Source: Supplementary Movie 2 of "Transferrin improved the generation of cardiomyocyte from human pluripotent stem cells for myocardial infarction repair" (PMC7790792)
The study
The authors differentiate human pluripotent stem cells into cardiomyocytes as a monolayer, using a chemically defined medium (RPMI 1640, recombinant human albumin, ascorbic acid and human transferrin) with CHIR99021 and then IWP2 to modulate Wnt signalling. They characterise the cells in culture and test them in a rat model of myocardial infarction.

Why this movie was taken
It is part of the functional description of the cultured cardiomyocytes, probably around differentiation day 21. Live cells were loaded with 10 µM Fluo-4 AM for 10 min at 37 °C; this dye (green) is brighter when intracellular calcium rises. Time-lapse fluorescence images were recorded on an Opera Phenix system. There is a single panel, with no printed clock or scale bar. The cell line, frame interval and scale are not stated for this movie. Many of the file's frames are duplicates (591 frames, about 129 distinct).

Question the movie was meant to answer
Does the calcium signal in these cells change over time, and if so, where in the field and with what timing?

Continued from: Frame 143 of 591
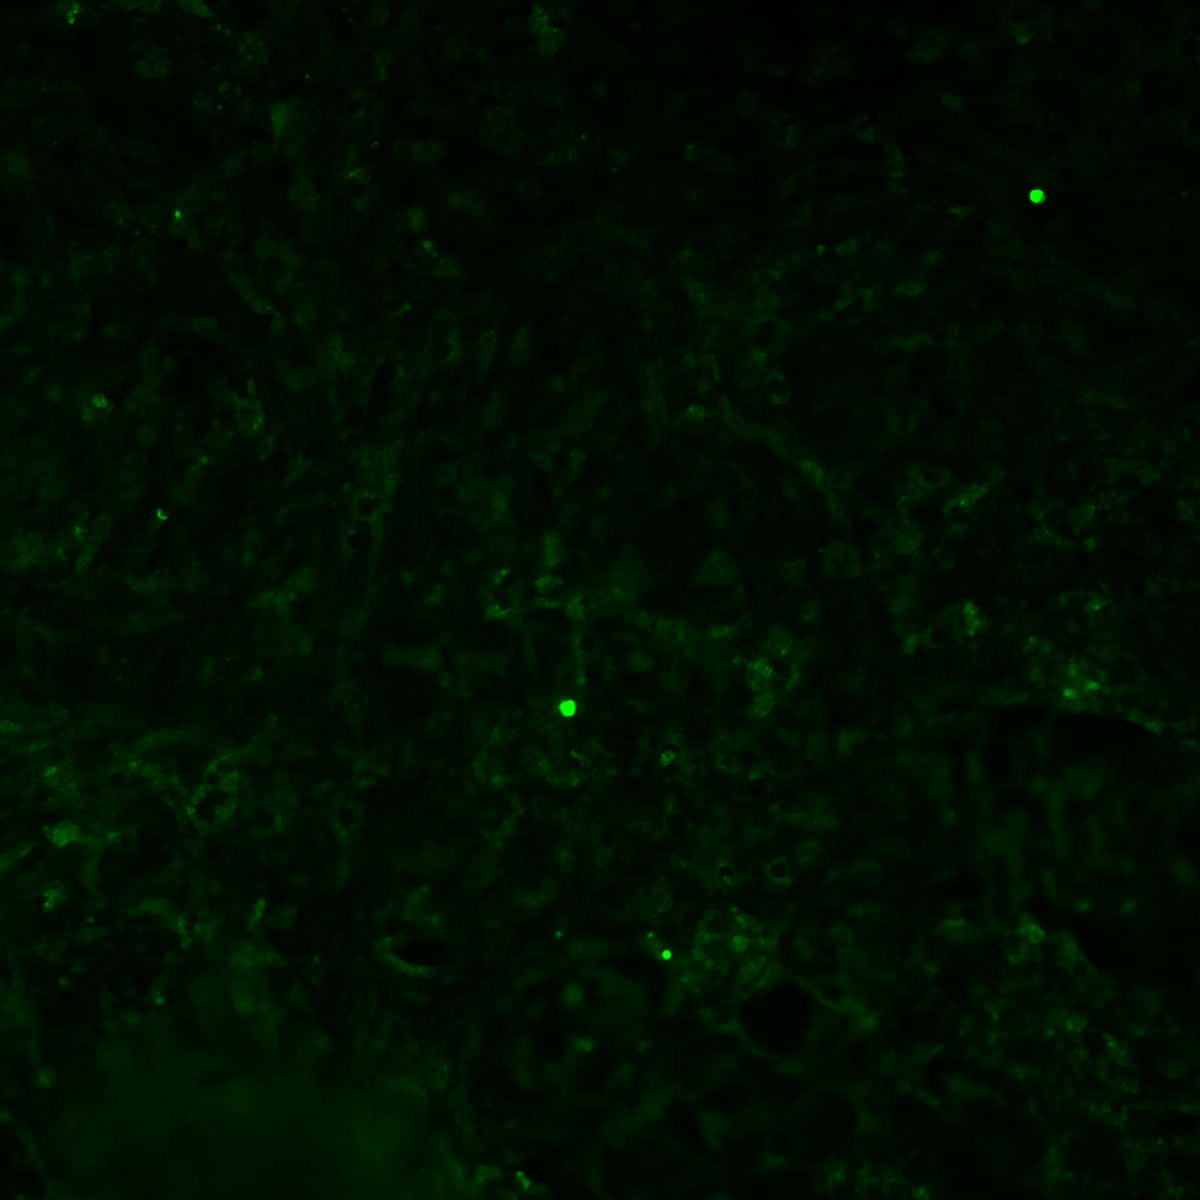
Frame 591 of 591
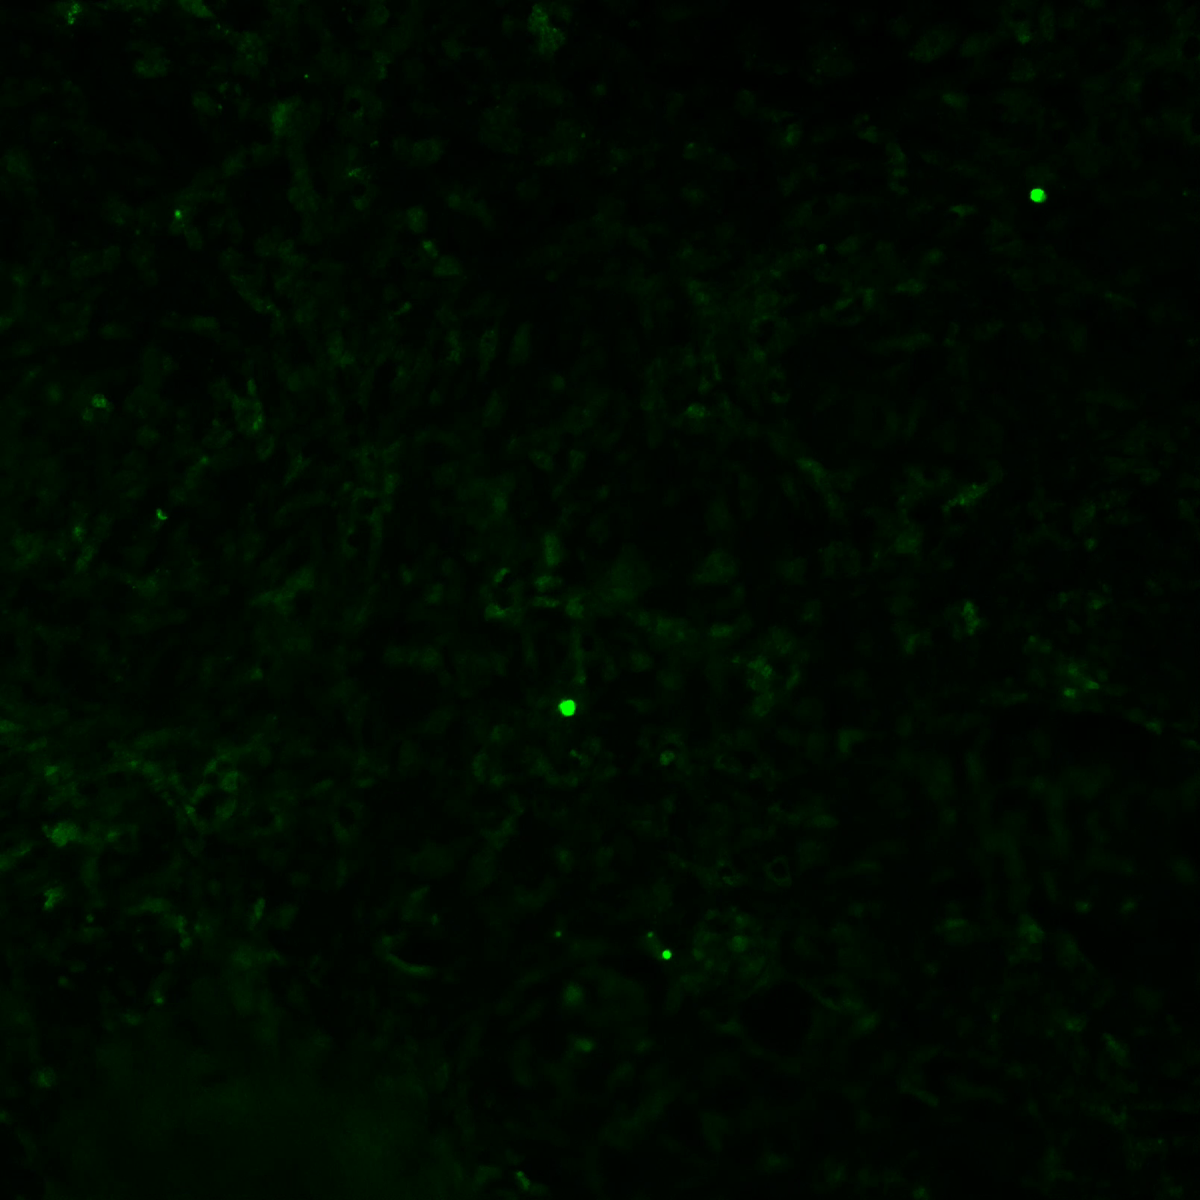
The sheet has gone through about eleven more calcium transients and ends the recording clearing another, so its cells still release and remove calcium. After one shorter interval of about 30 frames, the beats settle to roughly one every 40 frames. The gap-side cells keep leading and the upper-right corner keeps trailing, which suits a stable source and path of excitation rather than wandering pacemakers.

In the last transient the gap-side cells peak one image before the left-edge cluster and upper corners. Fluo-4 then falls by about a quarter in every region in the final step. The gap side ends lowest in its range, the left-edge cluster is intermediate and the upper-right corner is the least recovered, so recovery follows the activation order as SERCA and the sodium-calcium exchanger probably clear the early cells first.

Peaks and floors both sink by roughly a tenth over the later beats, as slow bleaching or dye loss would produce, but neither could cause the repeated swings. The floor does not climb, so there is no sign of progressive calcium overload. Coordinated cycling is well supported, but gap-junction conduction remains inferred, and neither beat rate nor wave speed can be obtained.

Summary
This sheet of stem-cell-derived cardiomyocytes cycles cytosolic calcium repeatedly and in concert. In cardiomyocytes generally, depolarisation triggers sarcoplasmic reticulum release through ryanodine receptors, then SERCA and the sodium-calcium exchanger clear the cytosol.

The movie opens near a Fluo-4 peak, and the whole sheet then dims. Cells bordering the dark gaps brighten at frame 21, and the upper left and upper right catch up at frame 31. The left-edge cells peak again near frames 71, 111, 141, 181 and 211, then about every 40 frames to 581, giving about 15 cycles. Each cycle roughly doubles the signal. From frame 211 most rises take one image and declines about three, as expected of fast release and slower clearance.

At frame 591 the whole sheet is clearing, the gap side furthest and the upper-right corner least. Peaks and floors both drift down by about a tenth over the later beats, probably through bleaching or dye loss, and the floor does not climb. Stores therefore probably refill between beats.

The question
Yes, the calcium signal changes over time, and the movie answers this clearly. Where is also answered: cells across the whole field take part, including the hazy tissue at the lower left. The order repeats, with the gap side first, the left-edge cluster and upper left later and the upper-right corner last. The round bodies show no clear cycling, but their cores are saturated. Timing is answered only in relative terms. New values appear every 10 frames, about four samples per cycle, and the lag across the field is roughly a tenth of a cycle. The true interval is unknown, so beat rate, wave speed and gap-junction conduction cannot be established. Monolayers are usually mapped at about 500 frames per second (PMC10487143).

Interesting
First, the gap-side cells lead every beat in which a lag can be seen, early and late in the recording. They probably lie nearer a pacemaker. The upper-right corner is later than the upper left although it is no farther from the gap side, so conduction may be slower on that path. I am confident of the lag and moderately sure of its direction: sparse sampling could alias faster beats, but reversed aliasing would also turn the quick rise and slow decline around. Fast optical mapping with pacing from different sides would test this. A gap-junction blocker such as carbenoxolone would help only with care, because it also disturbs calcium signalling directly in endothelium (PMC9328419).

Second, the beat is irregular early and steady later. The first interval is short, about 25 frames, the next ones shrink from about 40 to 30, and from frame 200 they stay near 40. The pacemaker may have settled after handling, warming or the start of illumination. I have low to moderate confidence, since aliasing or uneven acquisition could mimic it. The paper's bright-field movie, which has a clock, shows a sheet contracting about every 0.5 s, so a culture beating that fast would be easy to undersample. Timestamped imaging with varied light dose and temperature would tell.

Third, the cells appear to contract as their calcium cycles, but only slightly. Cells shift by about half a pixel between floor and peak, in a local pattern that repeats in separate sets of beats, and the saturated round bodies move with the cycle in different directions. The small size may mean weak contraction, a sheet pulling against itself, or coarse imaging. Confidence is moderate, as changing brightness can disturb motion estimates. Simultaneous bright-field motion tracking, with blebbistatin as a control, would test this.

